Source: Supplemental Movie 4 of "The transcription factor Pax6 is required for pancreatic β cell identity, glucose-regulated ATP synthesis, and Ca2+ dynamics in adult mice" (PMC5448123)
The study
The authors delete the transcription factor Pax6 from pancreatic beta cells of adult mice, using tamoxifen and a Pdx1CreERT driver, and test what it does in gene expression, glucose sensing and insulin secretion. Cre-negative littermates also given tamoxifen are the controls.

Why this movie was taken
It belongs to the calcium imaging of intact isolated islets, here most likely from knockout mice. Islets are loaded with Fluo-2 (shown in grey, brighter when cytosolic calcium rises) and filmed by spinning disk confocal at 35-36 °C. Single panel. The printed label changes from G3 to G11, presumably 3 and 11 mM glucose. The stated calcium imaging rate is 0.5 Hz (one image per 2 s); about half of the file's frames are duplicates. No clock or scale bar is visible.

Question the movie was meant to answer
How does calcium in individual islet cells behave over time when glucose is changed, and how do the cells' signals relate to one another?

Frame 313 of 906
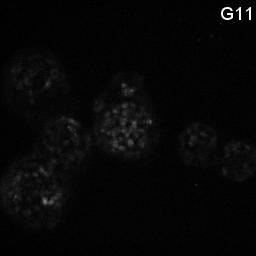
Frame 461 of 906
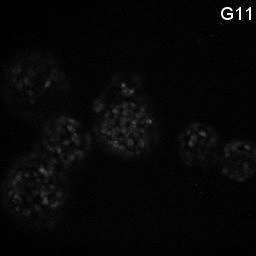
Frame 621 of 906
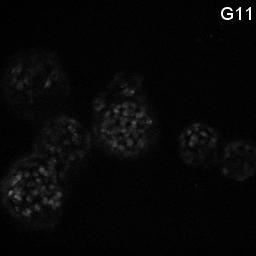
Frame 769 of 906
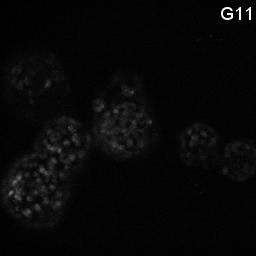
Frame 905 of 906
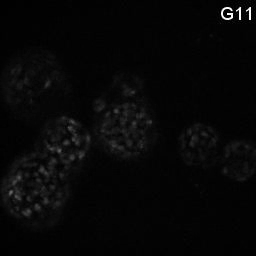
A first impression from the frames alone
The touching islet seems split into two calcium domains, and mainly the contact side follows the lower-left islet. Frames: at 491 and 853 the crescent far from the contact is clearly bright while the lower-left islet is low. At 769, and more weakly at 646 and 879, the lower-left islet is high and the touching islet's contact-side and lower-left cells stand out, while the far crescent is weaker. At 388, 440, 750 and 905 much of the islet is bright at once. Inference: excitation may enter through cells at the contact and only sometimes capture the far pole, which also has its own rhythm. This would explain why the islet often follows its partner yet also fires alone, which the notes treat as a whole-islet property. Known: gap junctions carry depolarisation between beta cells. Whether two islets pressed together form functional junctions is not shown here. These are sparse snapshots, so the split could be one wave caught at different phases.

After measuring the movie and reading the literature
Two touching islets lock their calcium pulses
In one pair of touching mouse islets, calcium pulses of the two keep step (26 of 49), sometimes sweeping the smaller islet from the contact outward, while its far edge also fires alone; which islet drives which could not be settled.

The first reader saw the touching islet (B) as two domains: a contact side that follows the lower-left islet (A), and a far crescent with its own rhythm. One pair in one movie can be tested, and it supports part of this.

What failed comes first. Which islet drives the other is not settled. Pulses repeat about every four images, so B one image after A (14 times) looks the same as B three images before A (16 times). Pulses that start from rest show no direction (8 of 25 A pulses followed by B, 4 of 14 B pulses followed by A; p 0.65). The idea that A's bursts gate the contact side also failed (p 0.2-0.3), and the lag gradient is mixed.

The split itself is real. Correlation with A falls from about 0.5 near the contact to zero at the far crescent, with one cell out of order. The far crescent is B's most excitable part: 11 of its 40 pulses leave the contact cells silent, as at 491. But the contact cells do not simply follow A: 29 of their 30 pulses come with a far pulse, and they stay almost flat when A fires alone. Four of five checked frames that suggested a split (645, 769, 853, 879) are moments of a larger wave.

What stands is that the two islets keep step. Of 49 A pulses, 26 have a B pulse in the same or next image, against 15.4 by chance (p<0.004), and none of 14 other islet pairs does this. A fast-correlation test gave one weak exception, top-left with A (p 0.019). Six of B's 39 usable events start clearly at the contact; all six come with an A pulse (6 of 25 with A, 0 of 14 without; p<0.004). They are not leaked light: the contact rises 0.73-1.39 times as much as A, against a median of 0.09 in A-only pulses.

The likeliest account is weak coupling at the contact, probably electrical. That cause is untested: nothing was cut, blocked or stained, and the pair may be one dumbbell-shaped islet. The control movie's touching pair is not locked, but it hardly pulses, and two other pairs there show small correlations.

The source paper reports coordination within islets, not between touching ones. Within-islet waves with changing origins are known. New here is the locking of one touching pair. Faster imaging before and after cutting the neck would settle direction and cause.

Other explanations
1. Single waves seen at different phases (the finder's own rival): true for 645, 769, 853, 879; false for 491 and the other far-only pulses. As the whole account: 0.1.
2. A's light leaking onto the contact side: contact-first waves rise 0.73-1.39 of A, A-only pulses 0.09 median. 0.05.
3. One dumbbell-shaped islet, not two: not excluded; a neck of cells joins them. 0.35. It would make this ordinary propagation within an islet.
4. Chance overlap of oscillators with similar period: p<0.004 by shifting, and none of 14 other pairs locks. But there is only one pair, and the fast correlation of the separate pair top-left/A reached p 0.019 (r 0.12, 1 of 10 pairs, uncorrected). 0.07.
5. A pulse starting near the contact and spreading both ways, or B leading by three images: not excluded; direction unresolved. 0.3 for at least many events.
6. Short-range diffusible ATP or K+ instead of junctions: not excluded. 0.2.

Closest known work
Nearest: PMC11820133 (passages read): within single islets, waves start at peripheral leader cells and the wave axis changes in 57% of islets. Same: edge starts and changing origin. Differs: origin not related to a neighbouring islet.
PMC5743929 (passages read): local and global waves from excitable sub-regions; cites that fast oscillations are not entrained among different islets in vivo. Same: partial events. Differs: no touching islets.
PMC3554663 (passages read): waves synchronise an islet; earlier reports of 1-2 s lags between regions.
PMC3585390 (passages read): correlation falls with distance within an islet.
PMC9274093 (passages read): coordinated fraction of islet area in NOD mice.
PMC6364940, PMC5325581 (abstract openings only): synchrony of separate islets by shared chemical signals.
Left as new: pulse-by-pulse locking of one touching pair, with contact-first waves only when the partner fires. Nine searches of open titles and abstracts found no such report; that is not proof of absence.

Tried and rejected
One-way driving A to B: first suggested by the +1 lag and the lead count (12, null 97.5% = 8), dropped because the -3 lag is as strong and pulses from rest show no direction (p 0.65). Gating by A's burst state: con/far 0.83 vs 0.23 but p 0.2-0.3 by shifting. Half-rise lags, A active vs silent: p 0.07. Lag gradient across B: slope p<0.004, but rank correlation p 0.059 and mean lead p 0.073. One B pulse (507) came one image before A, whose pulse then began at A's left side, away from the contact. Drift and duplicate images were ruled out.

